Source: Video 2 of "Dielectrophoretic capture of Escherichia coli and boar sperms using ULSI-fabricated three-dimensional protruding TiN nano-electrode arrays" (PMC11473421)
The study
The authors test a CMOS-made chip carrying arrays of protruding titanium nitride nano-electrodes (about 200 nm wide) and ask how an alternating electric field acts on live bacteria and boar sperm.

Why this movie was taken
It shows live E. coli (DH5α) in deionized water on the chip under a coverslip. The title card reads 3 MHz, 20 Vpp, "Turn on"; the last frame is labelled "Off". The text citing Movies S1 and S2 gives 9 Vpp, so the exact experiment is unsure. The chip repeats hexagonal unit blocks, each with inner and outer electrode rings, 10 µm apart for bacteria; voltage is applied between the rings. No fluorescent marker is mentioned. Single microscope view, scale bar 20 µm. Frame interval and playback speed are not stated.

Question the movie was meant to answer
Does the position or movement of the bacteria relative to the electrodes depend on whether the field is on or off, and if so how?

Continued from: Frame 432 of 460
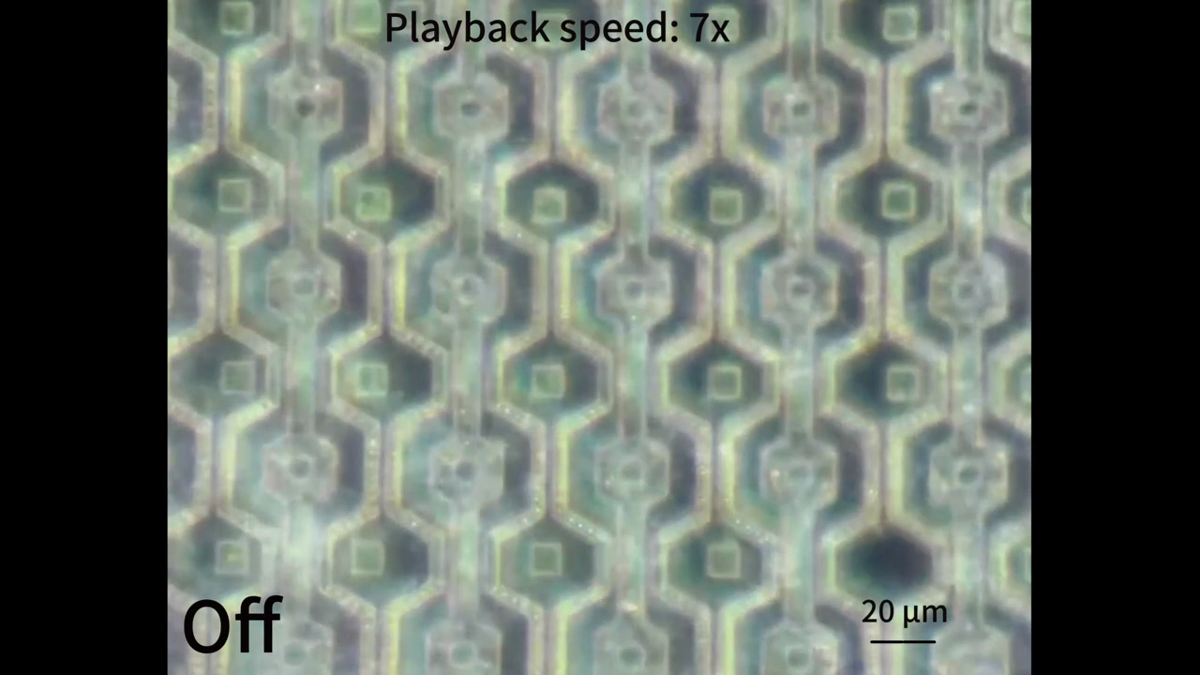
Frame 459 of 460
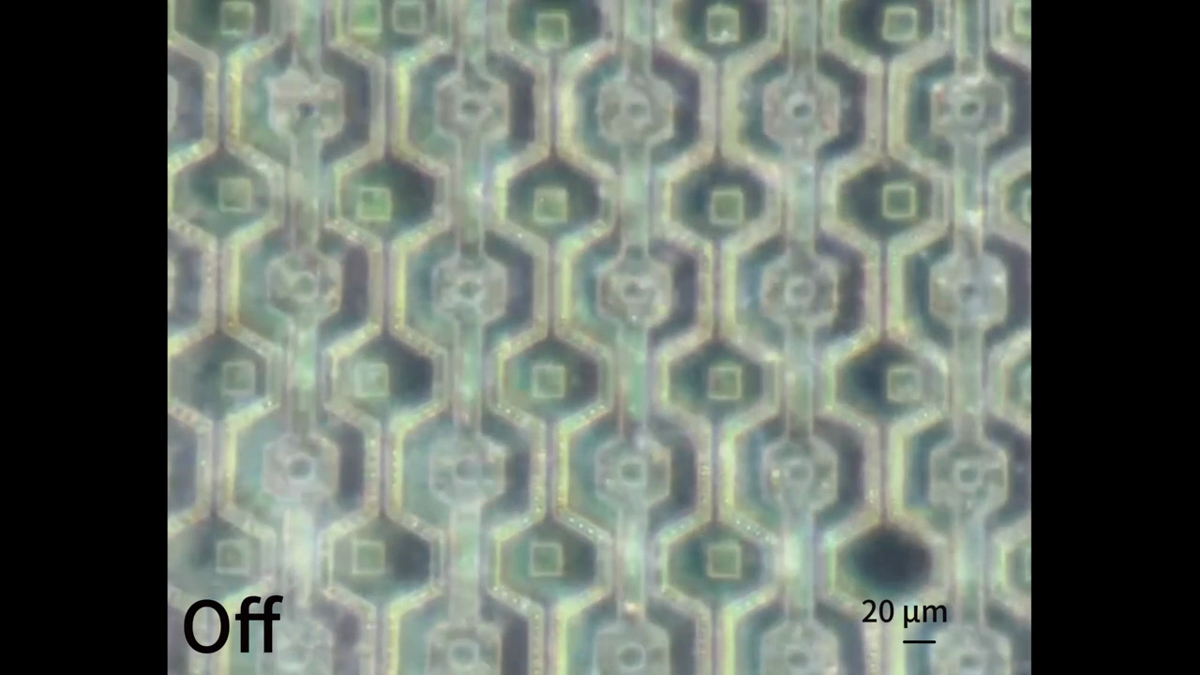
The bacteria are still wandering independently with the field off, and this last interval, about 6 s of real time at an assumed 30 frames per second, continues the slow mixing. Pale specks over the inner hexagons and strips brighten, fade and change shape without a common direction. Motion in the centres of the dark spaces around the central squares reaches a little over half of its level before the field, while the inner hexagons stay livelier than they were then. The even scatter seen before the field is returning, but is not yet restored about 33 s after the switch.

The regular outer-track points persist, as electrode tips would, and a few irregular specks still sit on inner rings, perhaps as stuck cells or chance visitors. The scale bar halves in the final frame while the chip keeps its size; the earlier bar matches the stated 10 µm gap, so the estimates still hold.

Overall, the cells went quiet and left the weak-field spaces while the field was on, then moved again from around the rings once it stopped. That supports capture by positive dielectrophoresis and release by diffusion, although no single cell is followed onto or off a tip.

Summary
In deionized water, *E. coli* carry a conductive cytoplasm inside an insulating membrane. A 3 MHz field should polarize that interior, so positive dielectrophoresis is expected to pull the rods toward electrode tips, with Brownian motion scattering them once the field stops.

Before the field, pale patches shimmered over the whole chip, including the dark spaces around the central squares, which lie outside the outer rings. When "On" appears at frame 82, the haze over those spaces drops by about 7%, and motion over the inner hexagons falls to about a third and later to about a fifth. Points on both rings sharpen until about frame 109, about 6 s later in real time (assuming 30 frames per second at 7x). The view then stays quiet and the spaces clear through frame 226, about 34 s after "On".

After the "Turn off" card, the second clip is equally quiet until the label changes at frame 318. Within about half a second motion rises about sevenfold, over the inner hexagons, gaps and strips but hardly in the dark spaces. These refill slowly from their rims inward and are still incomplete at frame 459, about 33 s later.

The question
Yes: both movement and position depend on the field. With it on, wandering is strongly suppressed and the weak-field spaces are emptied; with it off, wandering returns at once, starting around the electrode rings. The off switch shows this best, because it falls inside one continuous clip, whereas some real time may have been cut at the on switch. The uneven distribution just after "Off" shows that cells had been moved and not merely stilled. It fits positive dielectrophoresis, and not repulsion into the weak-field spaces.

The limits are that no single cell is seen travelling to or leaving a tip, most of the bright points are probably fixed tips uncovered as the haze clears, and motion of haze stands in for cell counts. Heating-driven flow cannot be fully excluded, though no streaming is visible. In the paper's companion movie (3 MHz, 9 Vpp), an arrowed cell crosses one of these spaces with the field on and ends at an outer ring, where it stays.

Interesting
1. After release, motion is about 20–40% higher than before the field over the inner hexagons, gaps and connecting strips, but far lower in the dark spaces (frames 335–366). Cells seem to have gathered inside the hexagons, even over strips without visible electrode rows. In a related chip from the same technology, the wires are buried under insulation and only the tips are exposed [PMC11983159]; field leaking from such wires might also hold cells. Confidence is moderate for the pattern, low for the cause. Counting fluorescent cells in each region and comparing them with a field simulation that includes the wires would test it.

2. The dark spaces refill from rim to centre over tens of seconds. This suits diffusion and suggests that most cells are not swimming, since a swimmer would cross a space in about a second. Confidence is moderate. Comparing a motile strain with a flagella-less mutant, at higher magnification in low-conductivity motility buffer, would test it.

3. A few irregular specks remain on inner rings with the field off (frames 432 and 459). They could be cells stuck through their outer surface, cells damaged by the strong field near the tips, or debris. Confidence that something persists is moderate; that it is cells, low. Propidium iodide staining, with unexposed controls and repeated on–off cycles, would separate these.

